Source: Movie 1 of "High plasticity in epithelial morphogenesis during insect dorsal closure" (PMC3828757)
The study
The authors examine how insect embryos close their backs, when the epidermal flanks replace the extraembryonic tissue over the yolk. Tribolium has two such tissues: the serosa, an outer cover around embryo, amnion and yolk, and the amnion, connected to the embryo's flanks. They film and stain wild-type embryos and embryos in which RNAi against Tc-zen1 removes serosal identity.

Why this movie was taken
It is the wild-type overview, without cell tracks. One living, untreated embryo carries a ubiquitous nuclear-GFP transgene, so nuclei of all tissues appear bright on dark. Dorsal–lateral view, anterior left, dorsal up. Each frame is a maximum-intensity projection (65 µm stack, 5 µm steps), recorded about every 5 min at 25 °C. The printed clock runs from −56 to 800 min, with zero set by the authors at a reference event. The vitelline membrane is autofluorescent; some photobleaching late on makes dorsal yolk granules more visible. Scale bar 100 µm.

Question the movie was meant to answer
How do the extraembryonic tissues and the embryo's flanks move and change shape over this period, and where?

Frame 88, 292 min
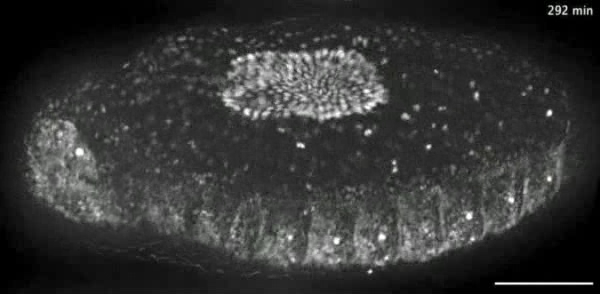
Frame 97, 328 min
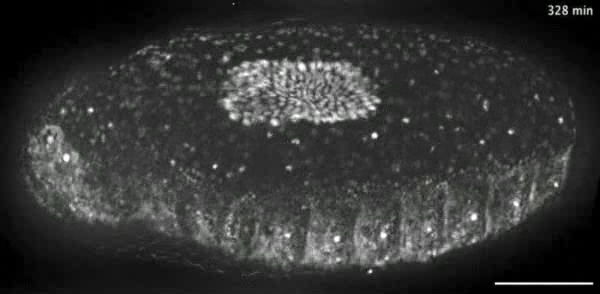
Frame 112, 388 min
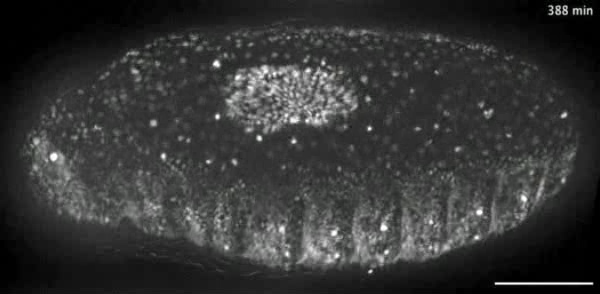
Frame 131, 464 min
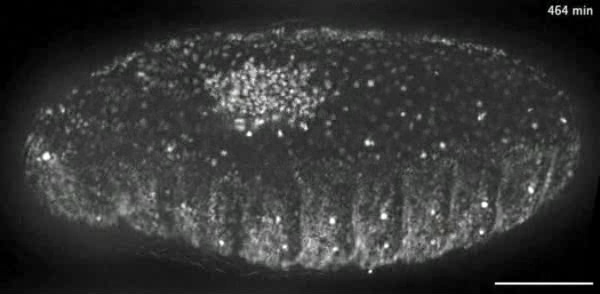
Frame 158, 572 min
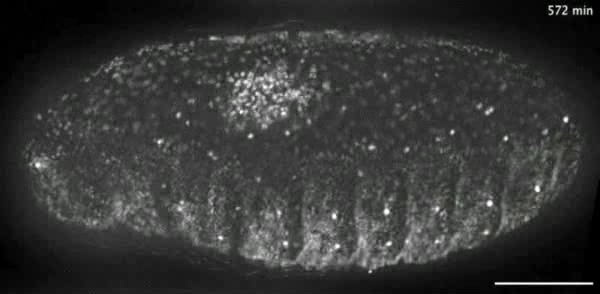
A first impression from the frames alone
Single abrupt convergence of serosa and anterior yolk cover, followed by a temporary forward tongue. Seen (measured in the notes): between 448 and 452 min the serosa jerks 3-7 µm toward the head, while nuclei between head and serosa jump 3-8 µm the opposite way. Trunk and posterior yolk hardly move. The serosal front then draws out 15-20 µm by 464 min and withdraws by about 500 min. Nothing else this late is so sudden. Inference: a local fold or contraction of the anterior amnion, a tear that releases tension, or a yolk contraction. It comes soon after the serosal nuclei lose their radial order, so loss of mechanical integrity could be linked.

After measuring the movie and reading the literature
A late, lone jerk in one beetle embryo
In one of two normal beetle embryos filmed, more than an hour after the regular waves across the yolk had died away, the tissue behind the head and the shrinking remains of the outer cover jerked toward each other once, and the remnant then drew out a short forward tongue that frayed and pulled back.

In the beetle, the serosa contracts onto the back, sinks and dies while the thin amnion holds the yolk. The first reader saw one sudden event late in this process. It is present in this embryo, and was absent in the one other wild-type embryo that could be checked. What causes it is untested: there is no amnion marker, raw stack or cut experiment.

Between 448 and 452 min the cover behind the head moves about 4 µm tailward and the serosa about 4 µm headward, each about ten times the preceding scatter. Locally the figures reach 7-8 µm. The eggshell and lateral trunk stay still and brightness does not change. The motion weakens over two more frames and reverses at 468-476 min. Meanwhile the serosal front is drawn about 18 µm forward and is back by 504 min; nuclei at its tip fray, and some stay forward.

It is not unique over the whole movie. Rhythmic waves bring the same regions together in five earlier frames by 5-10 µm, with a similar profile. The paper says these waves subside when serosal degeneration is far advanced. A straggling wave is therefore the main rival. In 5 of 5 earlier convergences, posterior and anterior yolk first move apart; this is not seen here, though it could fall between frames. In 5 of 5 the anterior flank flicks dorsally; here it does not, and its slight ventral drift is hardly above noise. The waves had been nearly absent for over an hour.

The direction of motion speaks against a tear between serosa and head, which would make the edges spring apart. A local shortening of amnion or yolk surface at the serosal front, pulling a still-attached serosa, fits best. Later work shows that amnion and serosa each form a dorsal organ and then separate, the amniotic one moving forward. That makes a contraction during separation plausible, no more. The first reader's fold or contraction is thus partly supported; the tear and the link to lost radial order are not shown.

The two embryos lacking a serosa show no counterpart but cannot test a serosal event. The figures drawn from this recording do not plot the anterior amnion or serosa at this time. I found no description in the source paper or in seven searches. An amnion membrane marker, imaged every minute in several embryos, would decide between contraction, separation and a stray wave.

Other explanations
Late straggler of the published phase-I waves (about 35%). For: displacement profile along x correlates with frames 60, 56, 52, 82 and 79 at r 0.71-0.85; size similar; the paper lets waves run until serosal degeneration is far advanced. Against: (a) regular waves (period about 3.7-3.8 frames) fade by about frame 108 (376 min), some 76 min earlier. (b) 5 of 5 earlier convergences above 5 px are preceded one frame earlier by a posterior-minus-anterior divergence of 9.8-14.4 px (frames 59, 63, 70, 74, 81); the value before 128 is 0.3 px. A precursor falling between two frames cannot be excluded at this frame interval. (c) The last divergences (frames 93, 97, 100, 105, 108) are followed by almost no convergence (-1.5 to 0.9 px). (d) In 5 of 5 earlier cases the anterior flank flicks dorsally (-2.8 to -8.0 px; r = -0.75 over frames 58-109); at 128-130 it reads +0.4, +0.9 and +1.0. The 128 value lies inside the quiet-period range (-1.5 to 0.7), so what is shown is absence of the dorsal flick, not a firm ventral motion.
Tear or loss of tension (about 10%). A tear between serosa and head would make the sides spring apart; they converge. A tear elsewhere or loss of transverse tension is not excluded.
Collapse or contraction of the anterior yolk (about 8%). The dorsal outline dips about 5 px at x=135-150 between frames 127 and 129; cause and consequence cannot be told apart.
Twitch or posture change (about 1%): lateral trunk still. Stage, focus or frame artefact (about 1%).

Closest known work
PMC3828757 (opened; nearest): phase-I waves across the dorsum. Same: back-and-forth motion of the same tissues. Left as new: one isolated convergence after the waves had faded, without posterior precursor or dorsal flank flick, followed by a tongue.
PMC4786423, Hilbrant et al. 2016 (passages opened): amnion and serosa form a bilayer and resolve into two dorsal organs that separate. Same: place and roughly stage. Differs: no abrupt convergence or tongue in the passages read.
PMC12538966, Pereyra et al. 2025 (passages opened): repeated contraction waves in Tribolium extraembryonic membranes before rupture and during retraction. Differs: earlier and repeated; nothing on a lone event during serosal breakdown in the passages read.
PMC6231767 (Megaselia serosa decoupling from the yolk sac; search opening only, not opened): early spreading in a fly.

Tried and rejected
Stage or focus step: rejected. Tear between serosa and head: rejected by sign of motion. Last regular wave: supported by profile and size, weakened but not excluded by the missing precursor and missing dorsal flick. Whole-region phase correlation gave -0.3 px for the anterior region at 128 with correlation only 0.49, against the finding; local block matching replaced it because the motion is not rigid. A check returned nothing and was replaced by a check. A lone shift in Tc-zen1 RNAi frame 129 (760 min) was considered as a repeat and rejected: dorsum and flanks shift forward together by 2.5-7 px, without convergence, and frames there are 10 min apart.

